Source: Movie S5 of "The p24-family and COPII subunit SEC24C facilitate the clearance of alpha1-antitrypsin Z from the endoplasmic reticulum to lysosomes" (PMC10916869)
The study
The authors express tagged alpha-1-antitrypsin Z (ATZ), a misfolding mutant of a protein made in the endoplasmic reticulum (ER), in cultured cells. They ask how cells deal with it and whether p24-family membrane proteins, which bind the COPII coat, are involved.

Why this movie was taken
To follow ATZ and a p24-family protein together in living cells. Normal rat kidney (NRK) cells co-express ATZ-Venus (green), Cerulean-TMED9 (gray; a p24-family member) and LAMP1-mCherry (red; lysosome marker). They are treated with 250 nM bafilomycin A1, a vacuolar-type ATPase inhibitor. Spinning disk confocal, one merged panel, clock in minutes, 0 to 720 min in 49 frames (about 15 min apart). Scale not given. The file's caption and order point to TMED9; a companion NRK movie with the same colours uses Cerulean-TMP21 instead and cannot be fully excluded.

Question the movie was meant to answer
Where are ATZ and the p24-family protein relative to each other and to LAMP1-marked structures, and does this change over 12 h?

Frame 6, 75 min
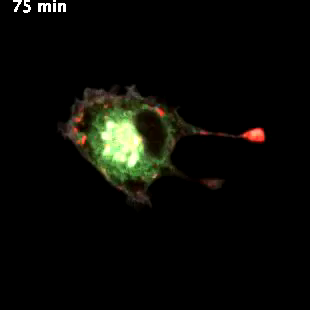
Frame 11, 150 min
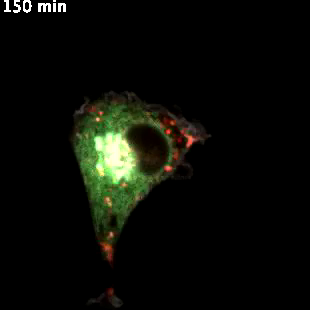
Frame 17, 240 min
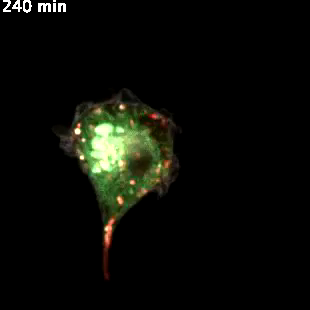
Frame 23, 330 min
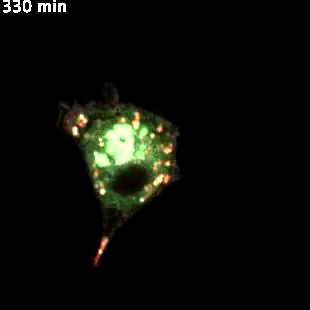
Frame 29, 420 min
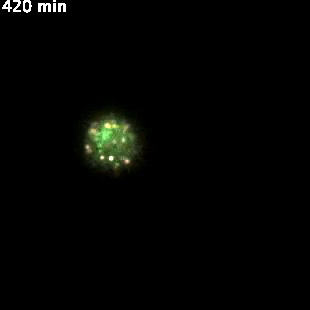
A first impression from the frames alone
LAMP1 leaves the ATZ core as mixed puncta multiply at the periphery, so apparent loading may partly be redistribution. Frames: to about 120-225 min the core of the ATZ mass has a clear LAMP1 contribution. By 285-360 min it shows ATZ with TMED9 and little LAMP1, while mixed ATZ-LAMP1 puncta become common at the edge and around the nucleus. Inference: the notes read this mainly as ATZ reaching existing peripheral lysosomes. ATZ-loaded, LAMP1-bearing compartments could instead leave the juxtanuclear core and disperse outward, so the fall in ATZ-poor spots would mix delivery with movement. LAMP1 in the early core could also be newly made protein in the Golgi. The core looks more mixed again at 390 min as the cell rounds, so section level matters. Fifteen-minute gaps prevent tracking single puncta.

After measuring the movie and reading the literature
Lysosome marker fades from core, without measured outward spread
In one filmed cell, and in none of five other movies clearly, a lysosome marker fades between about 3.5 and 5 hours from the central mass that holds a misfolded protein and its carrier TMED9, with no matching gain measured further out.

Limits first. The core loss rests on one cell and is not clear in any of five other movies: LAMP1 in the ATZ-rich area rises in S1, fluctuates in S2, falls slightly in S6, is too clipped in S7 and is flat in S8 (3-MA). The deciding tests, tracking or photoconverting lysosomes, a Golgi marker, raw channels and a z-stack, cannot be run on this file.

The reader saw LAMP1 leave the juxtanuclear ATZ mass while mixed spots grew common outside it, and suggested that loaded compartments move outward. The loss is real in this cell's display. At equal TMED9 brightness, core LAMP1 above cytoplasm drops from 26.7 to 4.0 between 120-225 and 285-360 min and stays at 1-5 to 390 min. An add-back test shows that clipping would not hide it. It falls to cytoplasm level, not zero: raw R-B goes from 45 to 34. The authors' LAMP1 panels of this cell show a juxtanuclear cluster at 0 h and weak haze at 4 h, while the movie shows the TMED9 mass becoming coarse lobes.

Outward movement is not supported. Zones outside the core hold about 71k display units before and 66k after, while the core loses about 20k, and spot counts do not rise after 120 min. They do rise before that, from 12.5 to 22.8, as a LAMP1-rich protrusion empties. The whole spot population gains TMED9, which fits filling of lysosomes already in place, though no spot was followed. Against this, there is a weak near-core bias at 0-105 and 240-285 min, clipping in bright spots, and total LAMP1 that is not conserved (about 112k to 81k). Some movement remains possible.

The early mixed spots hold mainly TMED9. In S5 TMED9 excess doubles from 30 to 62 by 300-345 min while ATZ excess is 0-4, reaching 19 only after division; Fig. 3D at 4 h agrees. S6 shows this in one window only, so the order is clear in 1 of 2 movies. ER haze could hide early ATZ, spot selection favours TMED9, and bafilomycin alone could trap it, so a true lag is only possible (0.25).

The nearest printed result is the source paper's LAMP1-free ATZ-TMED9 structure under 3-MA. ATZ-rich ER docking at endolysosomes (PMC12578312) agrees with in-place delivery. What is left as new is a one-cell time course and a tentative order of arrival. The cause of the core loss is untested.

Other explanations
1. Outward dispersal of ATZ-loaded LAMP1 bodies (reader's reading): about 15% as main cause. For: timing; weak near-core bias at 0-105 and 240-285 min; the mid zone rises slightly (about 20k to 23k). Against: core loses about 20k (28.7k to 8.5k) while near, mid and edge zones together go 71k to 66k; edge falls 33k to 25k; spot counts do not rise; ATZ in spots is not measurably above ER until after 300 min. Clipping in bright spots (saturated pixels 2% rising to 7-9%) hides some LAMP1, so a partial share is not excluded. Untested: tracking or photoconversion.
2. Newly made LAMP1 leaving the Golgi: about 30% as the source of core LAMP1 (compatible with the best reading). For: transient overexpression, diffuse signal at 225 min. Against: discrete small spots at 0 h in Fig. 3D. Untested: no Golgi marker.
3. Focus or section change: about 20%. For: apparently one plane, cell turns, budget not closed. Against: low in seven consecutive frames, 300-390 min, with TMED9 still bright; Perfect Focus used, which does not stop shape change. Untested: z-stack.
4. Display clipping or colour compression alone: under 10%.

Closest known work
Nearest, opened: PMC10916869 (source). Same cell; ATZ, TMED9 and LAMP1 together at 12 h; a LAMP1-free perinuclear ATZ-TMED9 compartment under 3-MA. Left as new: the time course of core LAMP1 without 3-MA (1 cell) and the order of TMED9 versus ATZ in LAMP1 spots (clear in 1 of 2 movies).
Opened in passages: PMC12578312. ER subdomains with ATZ dock at and fuse with RAB7/LAMP1 endolysosomes through VAPA-ORP1L-RAB7 contacts. Same: delivery to existing endolysosomes. Differs: no p24 time course and no core LAMP1 loss in the passages read.
Not opened, abstract openings only: PMC11414720 (TMED9 oligomers entrap misfolded cargo in the early secretory pathway) and PMC8938454 (Arl8b, RUFY3 and lysosome position); leads, not tests.

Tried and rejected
Bright-green core mask: falls only about 45 to 38 because it picks up spots; replaced by a TMED9-blob mask with matched intensity. Distance-from-core gradient as a dispersal test: mixed (two weak negative values, three with no effect). G excess as ATZ: rejected because G contains TMED9; G-B removed the apparent early ATZ gain. S7 as repeat: too clipped. Tracking not attempted at 15-min spacing. Searches on bafilomycin and lysosome or Golgi position gave no direct precedent, in a partial literature. Call budget spent, so no further control could be run.

